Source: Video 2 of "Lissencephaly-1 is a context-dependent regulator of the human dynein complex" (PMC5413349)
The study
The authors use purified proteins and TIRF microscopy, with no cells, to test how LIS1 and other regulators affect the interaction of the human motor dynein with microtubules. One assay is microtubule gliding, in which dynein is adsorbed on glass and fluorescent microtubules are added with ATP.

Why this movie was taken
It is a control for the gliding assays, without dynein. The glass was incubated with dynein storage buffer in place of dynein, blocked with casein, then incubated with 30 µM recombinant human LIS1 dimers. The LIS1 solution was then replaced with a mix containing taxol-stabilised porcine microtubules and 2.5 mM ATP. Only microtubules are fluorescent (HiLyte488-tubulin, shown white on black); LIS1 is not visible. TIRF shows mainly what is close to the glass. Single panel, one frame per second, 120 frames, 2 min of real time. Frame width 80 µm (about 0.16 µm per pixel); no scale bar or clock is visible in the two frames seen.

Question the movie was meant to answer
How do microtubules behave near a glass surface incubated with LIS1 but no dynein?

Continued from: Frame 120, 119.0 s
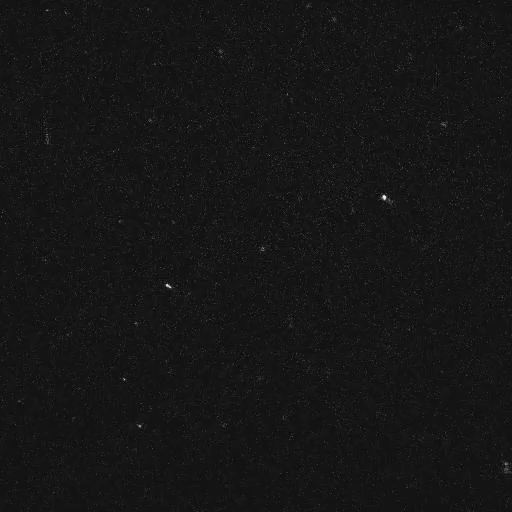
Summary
In a gliding assay, dynein fixed to the glass uses ATP to hold and push microtubules. With no dynein added, taxol-stabilised microtubules mostly behaved as free rods. At 0 s an 11 µm filament lay near the glass; within a second it swung roughly 30°, then see-sawed. Long filaments kept approaching and leaving, for example around 4–27, 45–57 and 81–107 s. Some returned within seconds, as slow diffusion of long rods allows. Fading most likely meant lifting out of the TIRF field, since taxol makes disassembly unlikely. From 64 to 79 s only parts of long filaments came into view, but later visits showed that they were still in solution.

Attachments were few. One bright fragment, probably a short microtubule held at one end, stayed fixed from 0 to 119 s, as did a few small spots; other spots landed and left. At upper left, a spot appeared by 45 s and stayed at one point to the end. A tail became recognisable from about 70 s, and at 91, 106 and 115–117 s nearly 16 µm of microtubule swung down from that point, so it was loosely held at its lower end. No filament glided.

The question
Near LIS1-incubated glass without dynein, most microtubules approach briefly, swing and leave; a few are held at a point, and none is carried along its axis. The movie answers clearly on gliding: ATP, LIS1 and glass gave no sustained directed transport. The companion gliding movie (Video 1) gives the contrast. There, with dynein alone, many filaments lie flat and travel. With dynein plus LIS1 they lie flat and hardly move: about 95% of the bright filament area is still bright 10 s later, against about 20% here, where far fewer filaments are at the glass at any time. Firm holding of whole filaments there therefore most likely needs dynein, not LIS1 on the glass alone. The preparations differ in LIS1 concentration and field, so the comparison is approximate. The anchored fragment and the upper-left filament are the exceptions here.

It answers only partly whether LIS1 binds microtubules. LIS1 is invisible, the amount remaining on the glass is unknown, and there is no LIS1-free glass without dynein to compare with.

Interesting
1. The upper-left filament is tethered but not tightly. Its lower end kept within about 1 µm of one point for most of a minute or more, yet slid about 1.5 µm along the axis from 98 to 102 s and back by 117 s. An estimate for a free 16 µm rod predicts far more wandering, so I am confident it is held. I am only guessing that the contact lets the filament diffuse lengthwise a little. Labelled LIS1, with and without LIS1 on the glass, would show whether LIS1 is at the contact.

2. The anchored fragment behaves differently. Its bright end stays within about 0.1 µm for two minutes, and its tail usually reappears at nearly the same heading, whereas the upper-left filament swings by 25° or more. It is probably stuck along a short stretch rather than at a freely pivoting point; confidence is moderate. Salt washes and polarity-marked microtubules could distinguish an end-specific bond from nonspecific adsorption or a defective patch of casein.

3. Some movements seem large for diffusion alone: roughly 30° within 1 s at the start, where about 10° would be typical for such a rod, about 40° over 46–49 s, and the clump's 3 µm shift at 38–39 s. Mobile spots show no common drift, which argues against steady flow but not against brief flow or out-of-plane tilting; confidence is moderate to low. Tracer beads and faster imaging would separate them.

